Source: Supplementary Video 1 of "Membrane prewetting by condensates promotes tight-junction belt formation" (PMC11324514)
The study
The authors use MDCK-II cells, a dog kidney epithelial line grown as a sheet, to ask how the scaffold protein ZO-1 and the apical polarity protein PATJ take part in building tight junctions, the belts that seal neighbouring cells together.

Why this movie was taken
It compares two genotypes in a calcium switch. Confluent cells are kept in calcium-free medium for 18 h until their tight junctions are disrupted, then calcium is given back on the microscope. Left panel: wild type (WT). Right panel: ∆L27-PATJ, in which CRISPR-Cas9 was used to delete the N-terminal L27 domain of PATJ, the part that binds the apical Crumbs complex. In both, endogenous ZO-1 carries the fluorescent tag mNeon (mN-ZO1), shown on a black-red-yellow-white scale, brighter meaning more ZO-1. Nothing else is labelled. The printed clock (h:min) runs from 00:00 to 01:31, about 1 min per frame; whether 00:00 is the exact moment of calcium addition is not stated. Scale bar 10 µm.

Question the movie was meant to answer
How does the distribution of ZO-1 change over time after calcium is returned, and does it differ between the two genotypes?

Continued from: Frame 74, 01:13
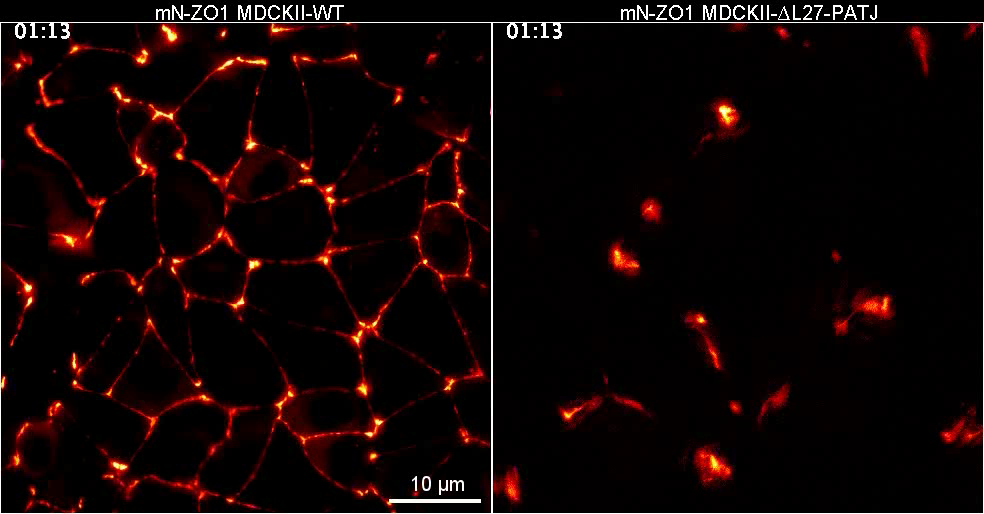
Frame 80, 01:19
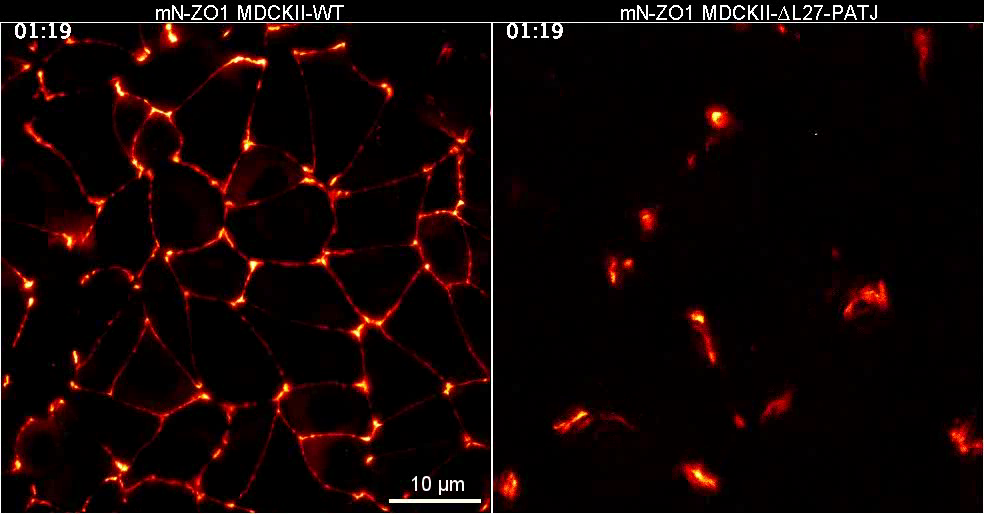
Wild-type cells are still maintaining their ZO-1 network, with only minor remodelling. Nearly all corners and borders stay in place, and the small upper-left cell keeps the outline it recently regained. Some contacts at the left still end freely, so the sheet is stable without every belt being visibly closed.

∆L27-PATJ cells hold one link, reshape another and lose coverage elsewhere. The central rod stays joined to its bright cluster, shortening slightly to about 5.5 µm, so this link is not as fleeting as many earlier ones. On the right, the thin bridge to a small cluster thickens by about 01:16, and the pieces become one curved patch, consistent with local coalescence. Meanwhile, a left-hand patch resolves into a short rod and a separate punctum, and the lower-left arc loses its third branch as its far arm fades. ZO-1 therefore still clusters and redistributes without the L27 domain, but probably lacks stable coverage between sites; tilted contacts leaving focus could also explain the fading.

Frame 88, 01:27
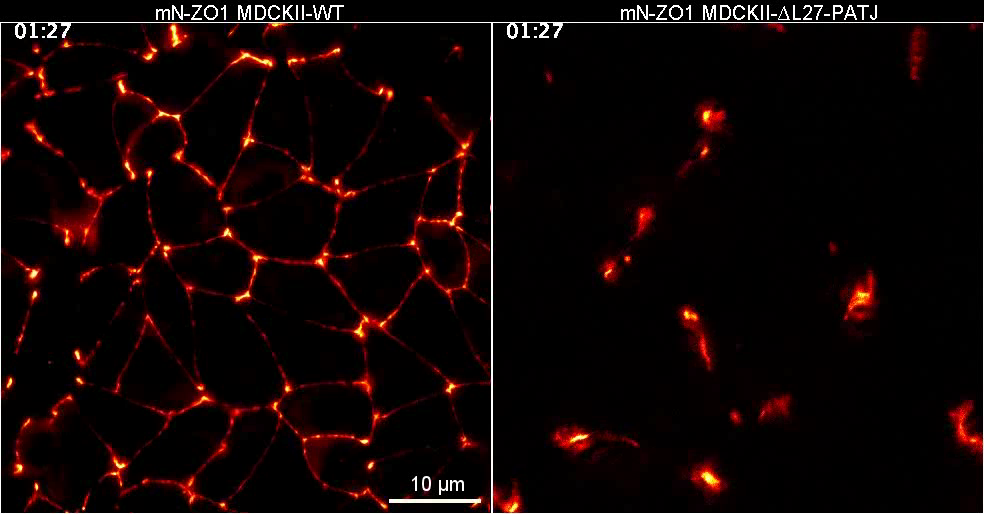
Wild-type cells still keep their ZO-1 network in place, with local lapses. Most corners and borders barely move, but the small upper-left cell comes apart from its neighbours at its lower corner: its curved left side stays bright, while the two contacts that met that corner at 01:19 now end short of it, leaving a gap of nearly 2 µm by 01:27. The contact partners hold their shape, suggesting a lapse in ZO-1 coverage or focus rather than separation of the cells, although a corner that is pulling apart cannot be excluded.

∆L27-PATJ cells extend thin ZO-1 strands between existing clusters. At the upper left, a faint punctum lengthens into a strand about 3 µm long, and by 01:26 a thin thread spans much of the gap between two clusters farther along. These pieces line up, so they probably mark one continuous cell edge with sparse ZO-1. The lower-left arc's far arm breaks up around 01:22, then returns as a fine tail by 01:26, while its near end becomes compact. The central rod stays linked to its head through a thinning neck. Contacts thus seem to outlast their ZO-1 coverage, although tilting through focus could mimic this.

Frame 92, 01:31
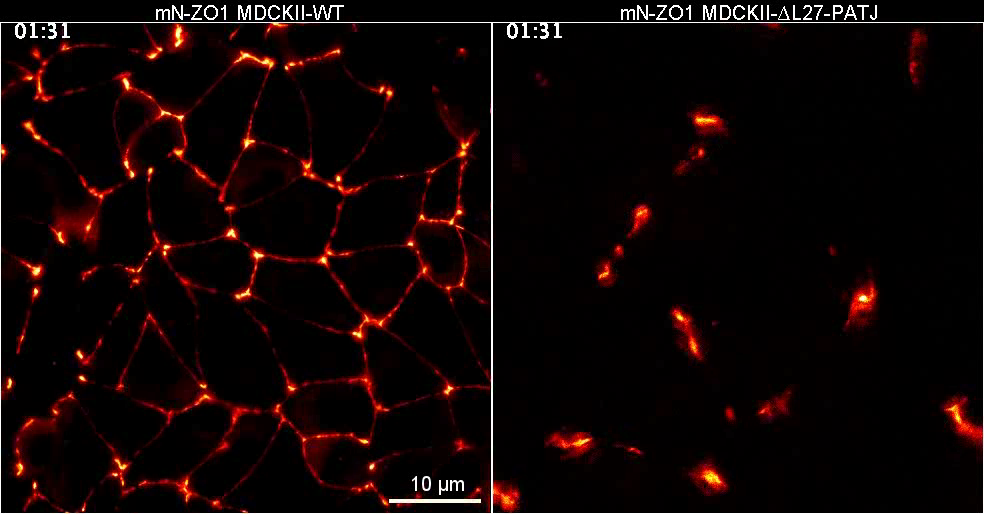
Wild-type cells end the movie with a nearly continuous ZO-1 network that is still being filled in locally. Most borders and corners hold position, while two upper-left contacts gain more even lines. The small upper-left cell's lower corner stays parted from its neighbours, an upper-right border fades into haze, perhaps by tilting out of focus, and some left-hand contacts still end freely.

∆L27-PATJ cells mostly condense ZO-1 again. The uppermost cluster tightens into a short bar, the strand below it splits into two spots, and the right-hand patch brightens centrally as its upper arm fades. The lower-left tail detaches by 01:31. The central rod stays joined to its head, its neck thickening as the whole shortens slightly, so that link is fairly durable.

Over 91 minutes, the mutant therefore clusters ZO-1 and spreads it briefly, but builds no visible closed belt, and its total lined length has not risen since about 00:25. In other MDCK work, PATJ without its L27 domain left ZO-1 disturbed but still gathered at three-cell corners and partly along borders (PMC10600057), so some bright patches here may be corners. This suggests that PATJ's L27-mediated link helps ZO-1 form or keep continuous coverage, although this single field cannot exclude much slower assembly or belts outside the focal plane.

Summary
Calcium lets E-cadherin hold neighbouring membranes together, giving ZO-1 a platform on which clusters can grow, spread and join into a tight-junction belt. At 00:00 wild-type ZO-1 is partly cytoplasmic and partly in puncta, with a few continuous stretches. Puncta multiply along contacts and lengthen into dashes by 00:10. These join into nearly complete polygons around central cells by 00:25. Lagging contacts then fill in, and from about 00:37 the cells mostly maintain the network: corners usually move less than a micrometre over six minutes, while local gaps open and refill. One central cell loses part of its top border after 00:31 and regains it by 00:46, then loses and regains its left border between 00:49 and 00:55. Some left-hand contacts still end freely at 01:31.

∆L27-PATJ cells also start without closed belts. Their ZO-1 gathers into separate patches that stretch, thin, split and condense again. Thin lines of 11 to 13 µm form by 00:25 but break within minutes. A few links last, notably one central rod joined to its head from 01:13, but no closed belt appears by 01:31. The L27 link is thus probably needed for continuous coverage rather than for clustering.

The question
Wild-type cells turn scattered puncta into nearly continuous belts, most rapidly in the first 25 minutes: ZO-1 lines in the field grow from about 40 to 200 µm by 00:25, then stay near 200 µm. ZO-1 signal in clusters and lines rises about fivefold by 00:25 while the diffuse signal in this plane hardly changes, so recruitment from the cytoplasm is likely but is not seen as depletion here. ∆L27-PATJ cells reach about 60 µm by 00:25 and do not increase afterwards; their longer lines are thin and temporary (00:25 against 00:31), and patches remain separate at 01:31. A close-up video from the same study agrees: a wild-type cluster extends along its contact to over 20 µm in about an hour, while a mutant one stays at about 4 µm. The movie answers clearly that the distributions differ in these fields. It answers only partly why: there is one field per genotype, no membrane or calcium marker, unknown display scaling, a scale bar on one panel only, and belts could lie outside the focal plane. The mutant plateau argues against assembly that is only slightly slow, but the movie cannot exclude assembly much slower than 91 minutes, nor show whether the barrier seals.

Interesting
First, wild-type ZO-1 remains brighter at many corners than along the thin borders between them (01:07, 01:31). Corners may gather ZO-1 under tension, or simply overlap several belts. The pattern is clear, its cause uncertain. Imaging tricellulin in full z-stacks, with laser cuts of borders, would separate these.

Second, mutant ZO-1 repeatedly extends and recoils along similar paths, such as the lower-left arc and right-hand tail. Contacts may persist while ZO-1 covers them unstably, as if spreading were poorly anchored; in other MDCK work, losing PATJ disturbed ZO-1 but not E-cadherin (PMC10600057). I am moderately sure, because focus could mimic it. Co-imaging E-cadherin in z-stacks, bleaching recovery and restoring full-length PATJ would test it.

Third, neighbouring wild-type cells differ in timing: left-hand contacts lag, and a few cells retain cytoplasmic ZO-1 at 01:31. Local adhesion, cell height or ZO-1 supply could limit assembly. I am fairly sure of the unevenness, not the cause. Tracking E-cadherin and total ZO-1 per cell through z would test this.

